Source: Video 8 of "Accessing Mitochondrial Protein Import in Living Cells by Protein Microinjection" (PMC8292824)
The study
The authors microinject purified, fluorescently labelled proteins into living cultured human cells and follow their distribution by confocal time-lapse microscopy, to study how proteins are delivered to mitochondria.

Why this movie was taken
It is one of the translation-inhibitor conditions. A HEK293 cell stably expressing MTS-Dendra2, a fluorescent protein located in mitochondria, was pre-treated with cycloheximide (100 µg/ml), which stalls translation but keeps ribosomes and nascent chains together. It was then injected with MTS-SNAP-tag, a SNAP-tag protein carrying a mitochondrial targeting sequence (from COX8A) and labelled with the dye Rho14. Three panels: left, MTS-Dendra2, marking mitochondria (green); centre, the injected MTS-SNAP-tag protein (red); right, both merged, where overlap of green and red looks yellow. One frame every 2 min; the printed clock (h:min) runs from 00:00 to 01:46. Imaging starts after injection, at 37 °C. Scale bar 10 µm.

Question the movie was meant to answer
Where in the cell is the injected protein over time when translation is stalled by cycloheximide, and does its distribution relative to the mitochondria change?

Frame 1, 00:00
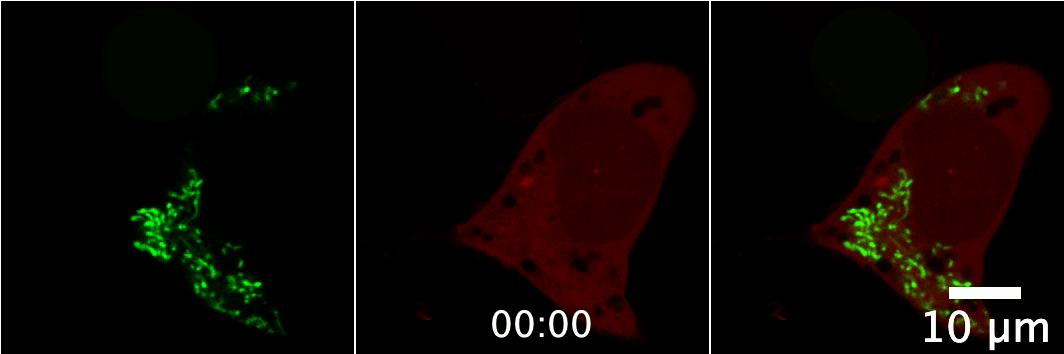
This HEK293 cell imports most of its mitochondrial proteins from the cytosol. In the pathway known from other work, receptors of the outer-membrane TOM complex recognise a targeting presequence, and the unfolded chain passes through TOM and then the inner-membrane TIM23 complex, drawn in by membrane potential and matrix Hsp70 (PMC8770809). Import can follow translation or begin while the ribosome is still working. Injecting finished MTS-SNAP-tag bypasses its synthesis, while cycloheximide holds the cell's own nascent chains on ribosomes; in yeast such stalled complexes pile up on TOM (PMC5623831). The movie therefore probes whether a ready-made precursor still gets in, perhaps in competition with them.

At the start, the injected protein is still a soluble cytosolic pool. It fills a faintly mottled cytoplasm, is excluded from round, vacuole-like compartments, and is about a fifth dimmer in the large nucleus; its modest size probably allows some passage through nuclear pores. A small nuclear spot and a brighter cytoplasmic patch beside the mitochondria may be local aggregates or binding sites.

The mitochondria are short tubules and fragments, crowded on one side of the nucleus with a few at the opposite end. Their MTS-Dendra2 shows that they imported protein earlier, not that they are importing now. The injected protein is not enriched on them; they are, if anything, slightly dimmer than the surrounding cytosol, as organelles that exclude it would be.

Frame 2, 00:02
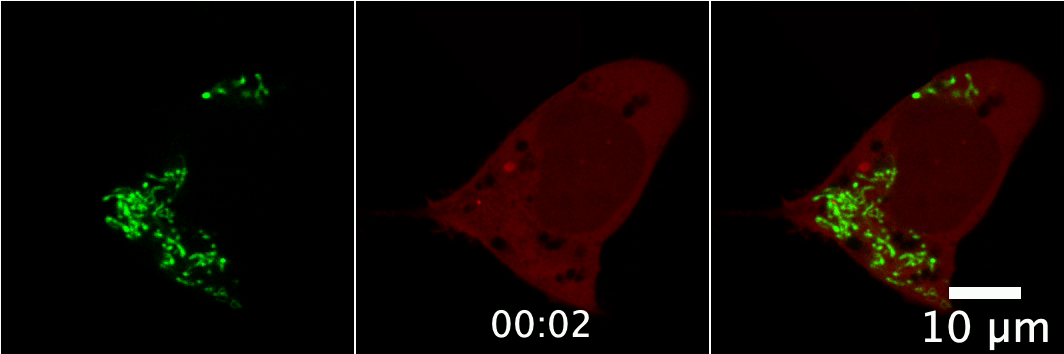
Two minutes on, the injected MTS-SNAP-tag is still a cytosolic pool. It remains diffuse, dimmer in the nucleus, and not visibly enriched along the MTS-Dendra2 tubules, so no import or surface docking is detectable yet. This interval is too short to say whether the precursor is import-incompetent or merely slow; a folded SNAP-tag domain would have to unfold before crossing TOM.

The cytoplasmic patch beside the mitochondria persists and looks rounder and more compact, which fits an aggregate or a compartment holding protein better than a transient fluctuation. A second small spot now lies within the mitochondrial cluster, but an isolated punctum there is not evidence of import. The nuclear spot has faded, possibly by leaving the focal plane.

The mitochondria have rearranged, with more interlaced tubules in the main cluster. Microtubule-based transport probably contributes, but the whole cell has shifted and the optical section may differ, so fusion cannot be inferred.

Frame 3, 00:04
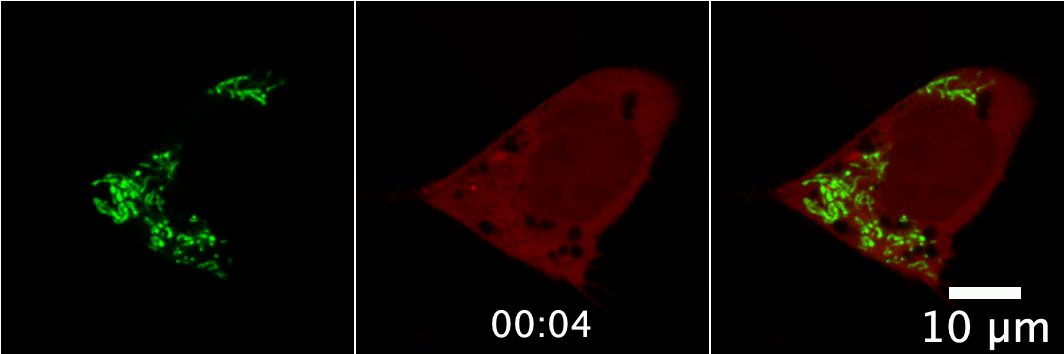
The injected MTS-SNAP-tag remains a cytosolic pool, with no detectable shift to mitochondria. It is still diffuse, dimmer in the nucleus and not enriched along the MTS-Dendra2 tubules. Four minutes of imaging still cannot separate slow import from none, and a small imported fraction could be hidden under the cytosolic signal.

The punctum inside the main mitochondrial cluster keeps its place among the same tubules, so it is probably a slow-moving or tethered particle rather than a freely diffusing one. The larger patch has become flatter and less distinct. That weakens my earlier reading of a compact aggregate: a deformable compartment, or an aggregate partly leaving the focal plane, fits as well.

Mitochondria remain mobile. The main cluster now shows more curved, looped profiles, and the group at the opposite end appears as longer tubules. Cytoskeletal transport and bending probably contribute, but the cell is also shifting and changing outline, so these tubules may simply have entered the optical section.

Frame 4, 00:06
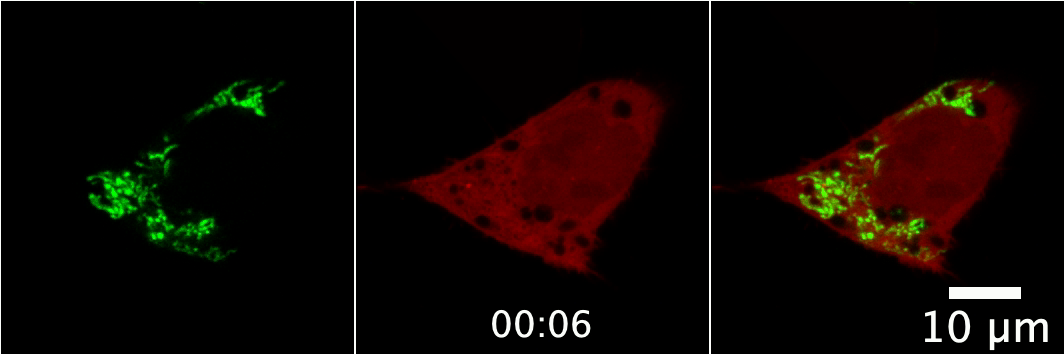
The injected MTS-SNAP-tag still behaves as a soluble protein that mitochondria have not taken up: the MTS-Dendra2 tubules remain slightly dimmer than the cytosol around them. The cell, however, is contracting. Its profile is about a sixth smaller than at 00:00, and the injected signal inside has risen by roughly 40% in the cytosol and more in the nucleus, which now nearly matches it. Retraction after injection probably thickens the cell, while diffusion through nuclear pores or a shifted optical section could contribute to the nuclear gain.

The nucleus now shows a few darker, blurred-edged areas. These are probably nucleoli, dense bodies that often admit less of a soluble protein, which fits a precursor dissolved in the nucleoplasm.

The brighter cytoplasmic patch is no longer distinct, so it was not a lasting, growing deposit in this plane; dispersal or movement out of focus would both explain that. The small punctum in the main cluster persists.

At the opposite end, mitochondria now crowd between two round vacuole-like compartments and extend along the nuclear edge. Organelle transport and crowding probably contribute, but the vacuole profiles have also changed, so more mitochondrial signal there does not show growth or fusion.

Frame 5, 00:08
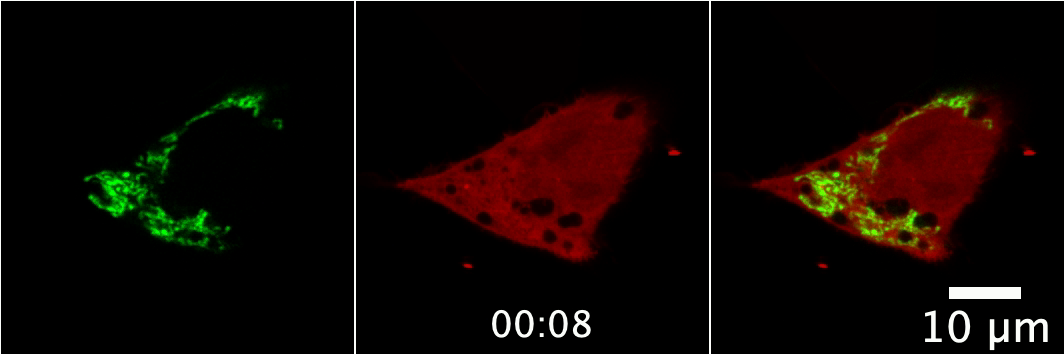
The mitochondria still show no detectable capture of the injected MTS-SNAP-tag after eight minutes of imaging, and the MTS-Dendra2 tubules remain no brighter in it than the cytosol between them. The punctum inside the main cluster persists as a compact spot but does not spread along the tubules, so it is a particle rather than the start of mitochondrial accumulation. The cell keeps contracting, and the injected signal in the nucleus now about equals that in the cytosol; passage through nuclear pores would do this, although the nuclear outline is also blurred, as if the section had moved toward the cell surface. The dim nuclear areas remain, which supports reading them as nucleoli.

Mitochondria now form a nearly continuous strand along the nuclear edge, bridging much of the gap between the far group and the rest. Transport through the narrow cytoplasm there is plausible, but tubules lying end to end, or newly in the optical section, would look the same as fused ones. Vacuole-like compartments near the lower mitochondria have larger profiles, with mitochondria packed around them; swelling, merging or a focal shift could each explain this. Faint bleb-like outlines at the nearby cell edge suggest local membrane protrusion.

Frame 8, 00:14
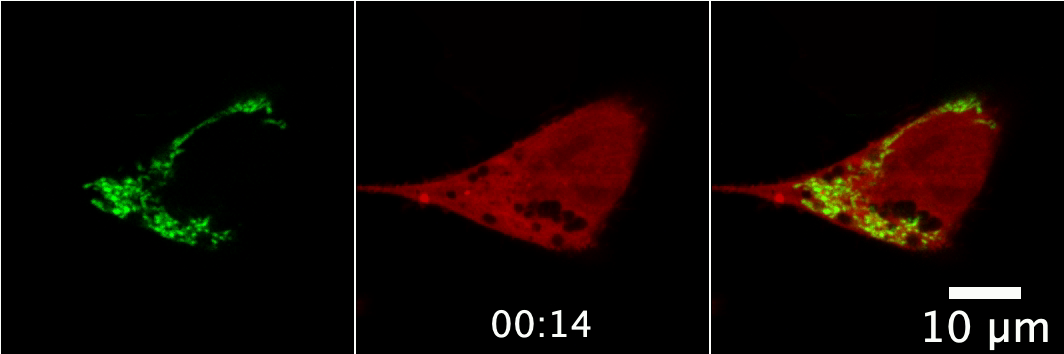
The injected MTS-SNAP-tag stays in the cytosol and nucleus, and mitochondria still do not concentrate it: after 14 minutes the MTS-Dendra2 tubules are no longer dimmer than the cytosol around them, but neither are they brighter. That loss of contrast could be the first import filling organelles that had excluded the protein, or blur from crowding.

A bright, compact focus appears by 00:12 where the cell tapers into its process and stays there at 00:14. It lies outside the mitochondrial cluster, so it is probably an aggregate or a vesicle holding injected protein, not import. The small punctum in the main cluster persists.

The cell's contraction ends: its profile settles by about 00:12 at roughly a third below its starting area, with the lower corner drawn in and the process broader and more continuous, probably through actin remodelling and adhesion changes. Vacuole-like compartments gather into a tighter group beside the nucleus. Mitochondria in the main cluster look shorter and more granular, which could reflect fission, but tilted or crowded tubules would look similar.

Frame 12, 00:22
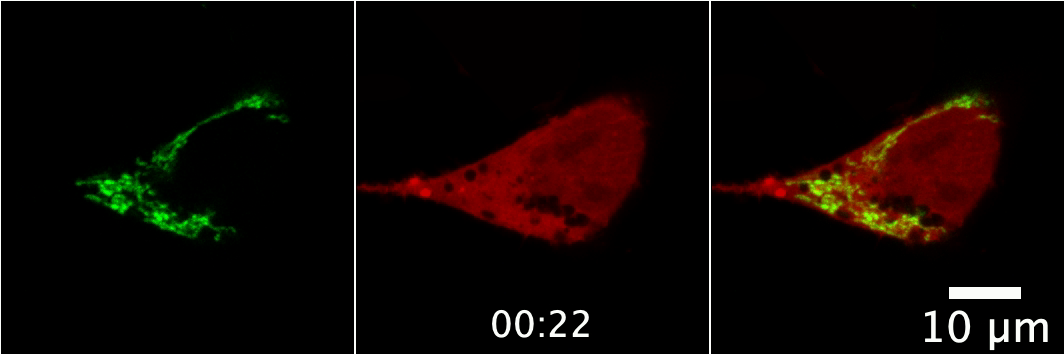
The mitochondria are beginning to gather the injected MTS-SNAP-tag. Most of it is still a diffuse pool, but from about 00:18 the MTS-Dendra2 tubules turn from neutral to slightly brighter than the gaps between them, by about 4–5% at 00:22, in the main cluster, the lower cluster and the far group alike. The change is too faint to pick out by eye from the merge, where any tubule in labelled cytosol looks double-labelled. It points to slow import or docking at TOM: in the paper's companion movie of SNAP-tag without the MTS, mitochondria stay darker than the cytosol.

A second bright focus appears by 00:20 at the neck of the process, about 2 µm from the first, which has persisted since 00:12. Both lack MTS-Dendra2, so they are probably aggregates or vesicles holding injected protein. The second could have arrived from the process or from another focal plane, so two foci do not show that aggregation is spreading.

Mitochondria reach a little further toward the neck as a thin tubule, probably along microtubules. The main cluster now shows clearer tubules and loops, which weakens my earlier suggestion of fission. Vacuole-like compartments beside the nucleus have smaller, more irregular profiles, through shrinkage, deformation or a focal shift.

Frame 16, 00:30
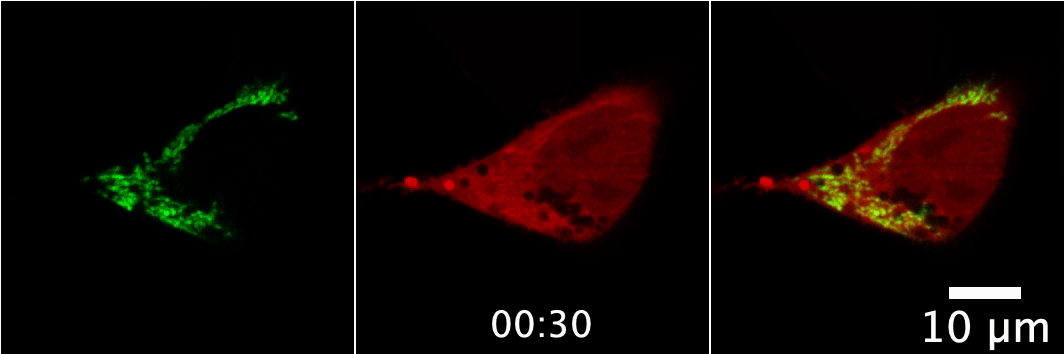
The mitochondria are now measurably taking up or binding the injected MTS-SNAP-tag. By 00:30 it is about 8% brighter along MTS-Dendra2 tubules than in the gaps between them, roughly twice the contrast at 00:22, and it draws a faint line along the mitochondrial strand at the nuclear edge. Meanwhile the nuclear signal has fallen by about 15% since 00:10 although the cell's total injected signal has barely changed, so bleaching is a poor explanation; part of the soluble pool is probably moving to the organelles. Tubules squeezed between the vacuole-like compartments still carry little, so uptake is partial or those profiles lie out of focus.

The two foci at the neck separate steadily, from about 2 to 5 µm. One stays in the process while the other keeps close to the cell body, so they are independent particles. The body is shifting away from the process, which becomes thinner and patchier, so stretching of the neck could carry them apart without motor transport. A small patch of injected protein also persists from 00:26 near the cell edge, outside the mitochondria, perhaps in a membrane fold or local accumulation.

The far mitochondrial group broadens and looks more granular as the adjacent cell edge extends; spreading, fragmentation or a focal shift could explain this.

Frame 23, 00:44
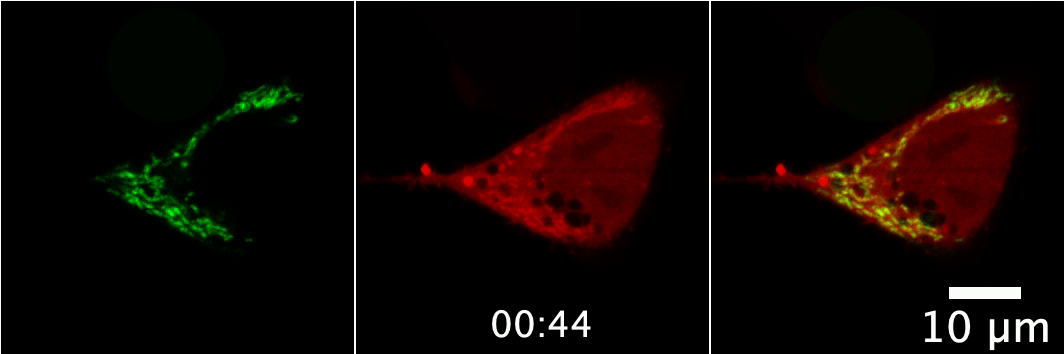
The mitochondria keep accumulating injected MTS-SNAP-tag, and the match is now visible directly. At 00:44 the protein is about 13% brighter along MTS-Dendra2 tubules than between them; it lines the strand at the nuclear edge, streaks the lower cluster, and marks the isolated tubule at the far end of the nucleus, where no dense organelle crowd confines the cytosol. That makes trapped cytosol an unlikely explanation, leaving import or docking at TOM. The nucleus continues to dim relative to the cytoplasm, as a draining soluble pool would.

The patch near the upper cell edge persists as a compact, mitochondria-free focus, now more like an aggregate or vesicle than a membrane fold. The two neck foci stop separating, at about 6 µm. By 00:44 the outer one bulges from the side of a thinner process, perhaps in a small membrane swelling, while the inner one lies against a round, dark, vacuole-like compartment.

Mitochondria become clearer, longer tubules aligned with the lower cell edge, while the strand thins, probably as they are rearranged along microtubules. This argues against progressive fragmentation. Neighbouring vacuole-like compartments look rounder, perhaps through swelling or fusion.

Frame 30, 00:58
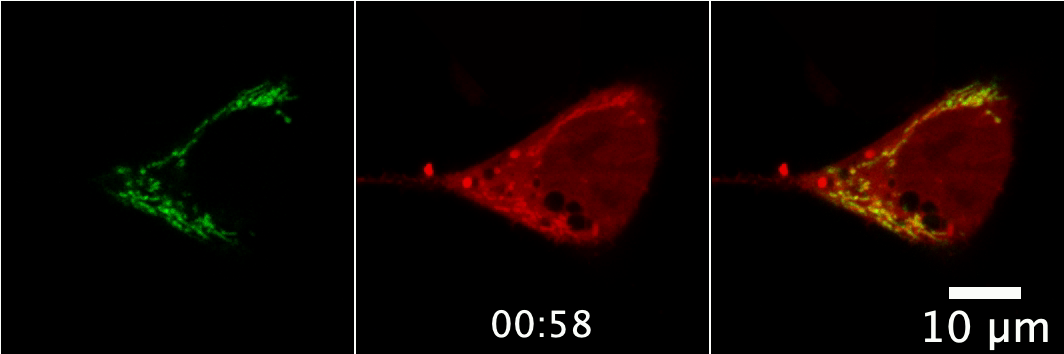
The mitochondria go on gathering injected MTS-SNAP-tag, slowly and partially, and the gain in contrast is flattening. It reaches about 16% along MTS-Dendra2 tubules relative to the gaps by about 00:52 and changes little to 00:58. By then the protein forms a bright line along the strand at the nuclear edge, a streaky pattern in the far group and lower cluster, and a short curved segment matching the isolated tubule at the far end of the nucleus. The nuclear signal is now more than a fifth below its level at 00:10 while the cell's total is nearly unchanged, as expected if mitochondria draw on the soluble pool, although a large pool remains.

A finished precursor needs no further translation, so post-translational import is probably under way despite cycloheximide. Docking at TOM, or stalling during translocation, would look the same at this resolution.

The neck foci keep their spacing, and another mitochondria-free focus appears beside the vacuoles from about 00:46, probably an aggregate or vesicle. Mitochondria thin out near the neck, leaving a clear space around the inner focus, and align as parallel tubules in the far group.

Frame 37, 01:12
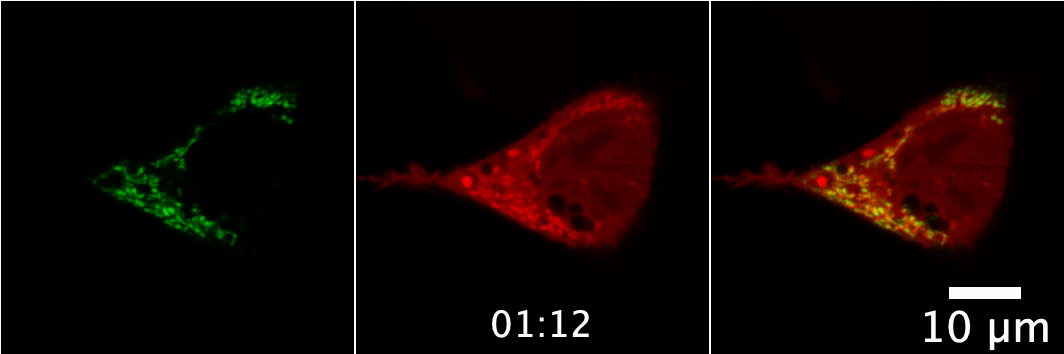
The mitochondria hold their injected MTS-SNAP-tag with little further gain in local contrast, and the association is now more convincing because the protein follows their changes in shape. As tubules in the main cluster and far group give way to shorter rods and granules, the injected signal there changes from streaks to a matching granular texture. From about 01:04 a short rod of injected protein also appears over the nuclear area, coinciding with a faint, isolated MTS-Dendra2 fragment, probably a mitochondrion above or below the nucleus. Confined cytosol cannot easily explain that. Import despite cycloheximide remains the likely cause, but surface-bound precursor is not excluded, and much protein is still cytosolic and nuclear.

The strand at the nuclear edge opens a gap by 01:12. With the shorter profiles, this could mean fission, perhaps from stress, although tubules tilting out of the plane would look similar. From about 01:02 mitochondria extend into the neck and curve around the inner focus and the vacuole-like compartment beside it, which now looks like a narrow dark crescent against the focus.

The outer neck focus fades from 01:08 to a faint blur by 01:12, while the process becomes ragged; movement out of the focal plane is the simplest reading, with membrane remodelling possible. The inner focus persists and itself lacks MTS-Dendra2.

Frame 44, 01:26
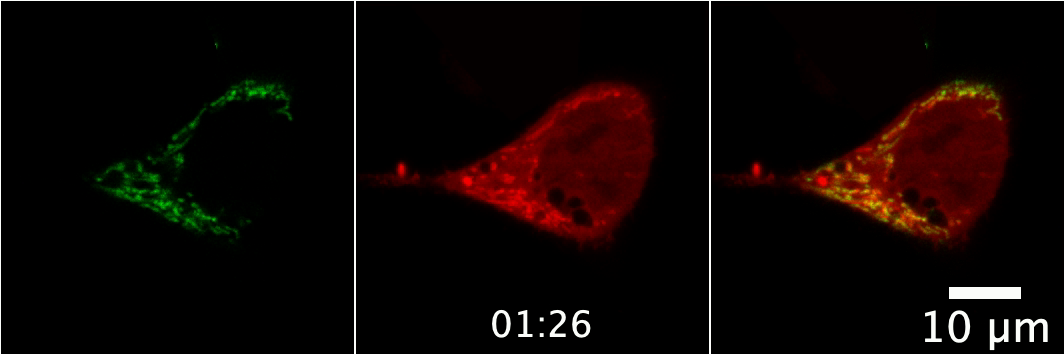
The mitochondria retain injected MTS-SNAP-tag, and the match is clearest where they are sparse. As tubules along the nuclear edge line up from about 01:14, the injected protein draws a sharp line with them, then follows the thinning, beaded far group and, more faintly, its hooked end beside the nucleus. Local contrast stays near 16–18%, while the nuclear signal keeps falling slowly. This tracking supports genuine mitochondrial association, most simply slow import that needs no ongoing translation. Entry into the matrix still cannot be told from precursor held at TOM, and a diffuse cytosolic and nuclear pool remains, so the process is incomplete.

The strand's gap closes from about 01:14, which weakens the case for lasting fission; tubules could have moved together, fused or returned to focus.

A focus is back on the process by 01:16, fades, and is bright again at 01:26, probably the outer neck particle moving in and out of focus. It now lies about 9 µm from the inner focus, so the neck has probably stretched further or the particle has moved outward. The focus near the upper cell edge dims after 01:12, while the inner neck focus persists.

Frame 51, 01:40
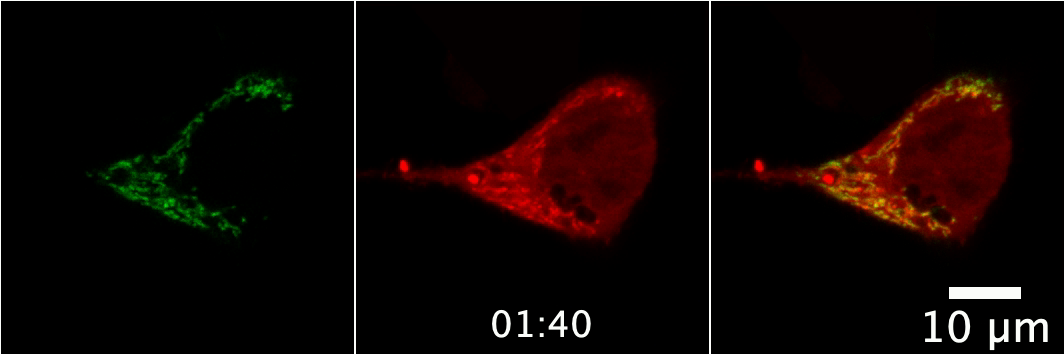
The mitochondria hold on to the injected MTS-SNAP-tag, with no clear jump in enrichment over these 14 minutes. The row of mitochondria beside the nucleus is now clearly matched by a beaded line of injected protein, sharpest from about 01:36. At the far group, the injected protein first traces the hooked tubule, then breaks into granules as the MTS-Dendra2 profile does. This continued tracking fits slow, translation-independent import, or precursor stably held at the surface. The remaining cytosolic and nuclear pool suggests that import capacity, unfolding or competence of the precursor is limiting.

The dark crescent beside the inner focus widens from about 01:32 until it wraps much of the focus, and the mitochondrial ring around both becomes brighter and more complete by 01:36. The vacuole-like compartment was already there, so this is not a new structure forming: the focus is probably pressed into or enclosed by it, perhaps an endolysosome or autophagic vacuole, which favours sequestered protein over a free cytosolic aggregate. The outer focus dims around 01:30 and brightens again by 01:34, as expected for a particle crossing the focal plane. Vacuole-like compartments beside the nucleus become flatter and more irregular, through deformation or a focal shift.

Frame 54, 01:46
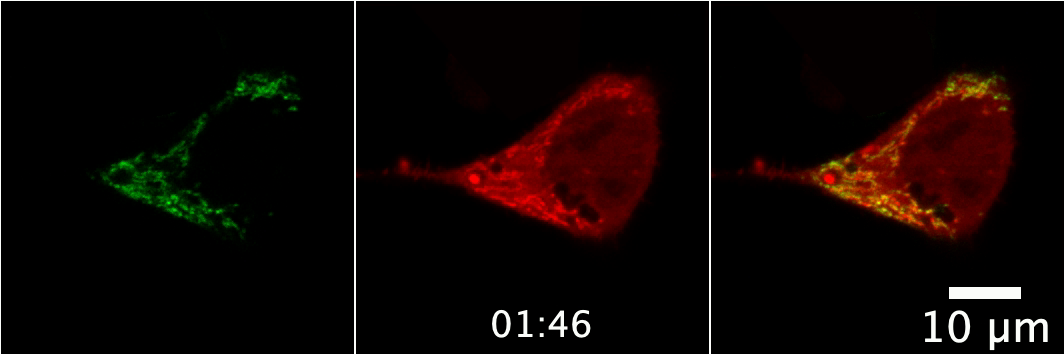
The movie ends with the mitochondria carrying injected MTS-SNAP-tag, while much of the protein stays in the cytosol and nucleus. The MTS-Dendra2 profiles in the lower cluster look netted at 01:42–01:44 and return to parallel streaks by 01:46, and the injected protein changes with them. The broader far group is matched too, with no clear gain in enrichment. The nuclear pool has lost about a third of its signal since 00:10 with the cell's total nearly constant. The sequence, diffuse at first, faintly mitochondrial from about 00:20 and near its plateau by 00:52–00:58, fits slow import despite stalled translation. Precursor held at TOM remains possible. Photoconverted MTS-Dendra2 leaking into the dye channel is unlikely, because mitochondria in the companion cell given SNAP-tag without the MTS stay dark in that channel for over three hours. The untreated companion cell follows nearly the same time course, so cycloheximide caused no obvious delay, with one cell per condition.

Vacuole-like compartments beside the nucleus look round at 01:44 and flattened again by 01:46. This rapid reversal suggests focal movement and weakens my earlier readings of swelling, and of fission from granular profiles. The inner neck focus keeps its dark crescent and mitochondrial ring, supporting sequestration in a vacuole; the outer one dims again, probably leaving focus.

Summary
In this HEK293 cell, import of a finished precursor needs a presequence recognised by TOM, an unfolded chain, and membrane potential and matrix Hsp70 to draw it through TIM23 (known from other work, PMC8770809). Cycloheximide stalls the cell's own translation, so the injected MTS-SNAP-tag must be delivered post-translationally. In the first 12 minutes the cell contracted to about two thirds of its area and its injected signal rose; the protein was a soluble pool, excluded from vacuole-like compartments and slightly dimmer on mitochondria than around them. Mitochondria became faintly brighter than the gaps between them from about 00:18–00:22, by about 8% at 00:30, 13% at 00:44 and 16% by 00:52–00:58. The contrast then stayed at 15–18% while the protein followed mitochondrial lines and granules to 01:46. The nuclear signal fell by about a third from 00:10 while the cell's total barely changed, so the soluble pool was probably redistributing, not bleaching. A large pool remained. Mitochondria meanwhile rearranged, probably along microtubules, and bright mitochondria-free foci, probably aggregates or vesicles, appeared at the neck from 00:12. Many apparent changes in vacuoles and tubule length may be focal shifts.

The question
Largely answered for this cell. With translation stalled, injected MTS-SNAP-tag begins in the cytosol and nucleus, then gradually and partially redistributes to mitochondria: detectable by 00:22, plain by eye from about 00:44, and near its plateau by 00:58. The companion movies support an MTS-dependent process. In the untreated cell the match appears and grows at nearly the same times; without the MTS, mitochondria stay darker than the cytosol for over three hours; with the uncoupler CCCP no lasting accumulation builds up; and in the puromycin-treated cell the match is already clear by about 00:10. Cycloheximide therefore neither blocks nor obviously slows delivery, but each condition is one cell. The movie does not show whether the protein entered the matrix or was held at TOM.

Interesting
First, accumulation is gradual, with half its final contrast reached at about 30 minutes, and resembles the untreated cell, whereas puromycin, which releases nascent chains, gives a faster rise. Stalled chains may keep occupying import sites that puromycin frees; cycloheximide does trap ribosomes on TOM in yeast (PMC5623831). Unfolding of the SNAP-tag may also limit the rate. I am fairly sure of the time course, unsure of the cause. Tests: many cells per drug, puromycin after cycloheximide, a destabilised SNAP-tag, and protease protection.

Second, the inner neck focus appears at 00:12, lies against a dark vacuole-like compartment from about 00:30, is ringed by mitochondria from about 01:02, and by 01:36 is largely wrapped by the dark crescent. It may be injected protein sequestered in an endolysosome or autophagic vacuole. I am confident it persists, much less so of its identity. Test: LAMP1 or LC3 markers, z-stacks and autophagy inhibition.

Third, MTS-Dendra2 dims by roughly a third between about 00:10 and 01:46. It also dims in the untreated cell, so lost replenishment under cycloheximide is not needed; bleaching or focus could suffice. Photoconversion would mimic import, but the control without the MTS argues against it. I am fairly sure of the dimming, unsure of its cause. Test: image uninjected cells identically, with and without cycloheximide.

